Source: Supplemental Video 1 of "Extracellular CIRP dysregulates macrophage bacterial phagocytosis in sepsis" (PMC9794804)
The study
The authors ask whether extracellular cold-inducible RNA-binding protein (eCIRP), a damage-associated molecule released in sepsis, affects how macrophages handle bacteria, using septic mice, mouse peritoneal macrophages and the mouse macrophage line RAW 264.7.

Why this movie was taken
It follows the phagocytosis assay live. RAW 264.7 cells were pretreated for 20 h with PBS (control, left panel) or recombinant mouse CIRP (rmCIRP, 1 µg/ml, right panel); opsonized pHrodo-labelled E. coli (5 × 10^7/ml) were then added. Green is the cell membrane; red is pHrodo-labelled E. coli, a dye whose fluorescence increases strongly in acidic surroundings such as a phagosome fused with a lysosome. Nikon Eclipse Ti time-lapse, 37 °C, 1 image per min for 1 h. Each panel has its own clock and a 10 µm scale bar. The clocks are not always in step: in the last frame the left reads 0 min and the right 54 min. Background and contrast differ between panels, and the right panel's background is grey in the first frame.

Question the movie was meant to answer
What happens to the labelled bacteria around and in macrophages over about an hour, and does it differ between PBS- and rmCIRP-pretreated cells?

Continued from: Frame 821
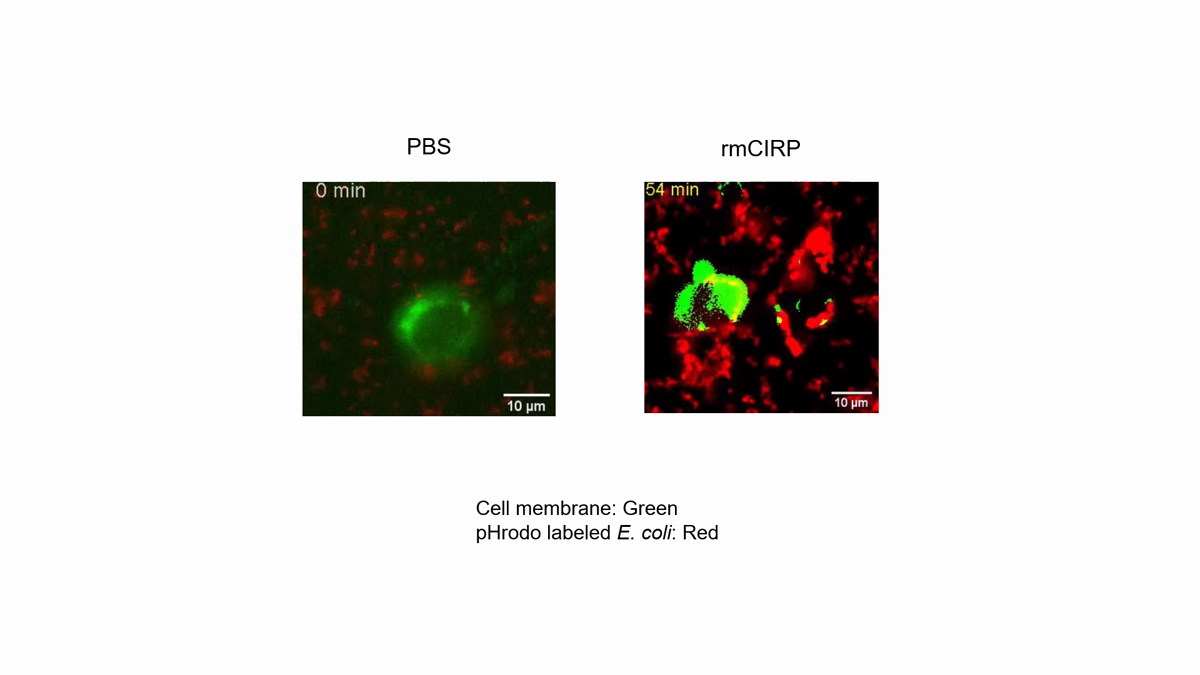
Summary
Macrophages bind opsonized bacteria, wrap them in actin-driven membrane and acidify the resulting phagosomes, which should brighten pHrodo. The PBS macrophage starts at 0 min among many dim bacteria with no clear internal signal. Its pHrodo signal is distinct at one margin by 7 min, becomes a crescent by 28 min and a thick band around a dim, probably nuclear, region by 42 min. Total signal roughly doubles between 14 and 28 min while bacteria outside stay dim, so uptake and acidification are the likely cause. One spot comes close to a single engulfment: it lies at the edge until about 11 min, moves inward in steps of about 2 µm, and doubles in brightness by 18 min. A row of pHrodo bodies builds from 38 min along a thin process present since the start, and by 53 min the band has spread into it.

The spindle-shaped rmCIRP macrophage gains pHrodo spots at its tips and side from about 5 to 12 min. It draws the cluster at one tip about 8 µm toward the cell body between 8 and 44 min, fastest at first. Its side cluster brightens mostly between 14 and 20 min, and a cluster near the opposite margin is bright by 38 min; its total signal then levels off, apart from fluctuations at one tip. Its tapered neighbour gains only faint edge streaks, no brighter than free bacteria, while remodelling its membrane.

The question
Partly. The PBS cell accumulates a large pHrodo load, whereas one rmCIRP cell gains discrete clusters and the other almost nothing bright; a third, partly in view, shows none inside. The matched 28 and 49 min frames show this best, and 53 min shows the full PBS load. This fits reduced phagocytosis after rmCIRP but cannot establish it: there is one PBS cell, whose second run is a replay, and two main rmCIRP cells, with unequal displays. Visible bacteria were about fourfold sparser per area around the rmCIRP cells for most of the hour; even the harsh 54 min display brings them to only about half the PBS density. Fewer encounters therefore remain possible, although the tapered cell left bacteria uncaptured within a few micrometres. The spindle cell shows that capture, inward transport and probably acidification can still occur after rmCIRP. The movie cannot separate poorer binding, engulfment or acidification.

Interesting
1. The PBS cell loads bacteria opposite its strongest membrane label. It may have a preferred capture side, or gather phagosomes there. The asymmetry is clear in this cell; its cause is uncertain. Three-dimensional imaging with actin, nuclear and microtubule labels, with and without dynein inhibition, would test this.

2. The spindle-shaped rmCIRP cell draws bacteria in from its tip, yet its main clusters end near its margins, and its neighbour carries much less. rmCIRP might slow later transport or uptake, or both might depend on cell shape. I am fairly sure of the inward movement, because free bacteria beside it stayed still, but not that rmCIRP causes the marginal pattern. Many cells per treatment should be scored for shape, with an outside-only bacterial stain, a pH-insensitive bacterial label and LAMP1.

3. The membrane-labelled body beside the tapered cell keeps its place for 34 min, moves more than 1 µm toward the cell within a minute, then vanishes as a knob appears, and the bacteria beside it end at the knob's base. The cell may bind or engulf the body together with bacteria, withdraw its own protrusion, or bleb as the body drifts off. Confidence is low, because the knob is much dimmer than the body. Faster z-stacks of differently labelled cells, then apoptotic-cell and bacterial uptake assays, would distinguish these.

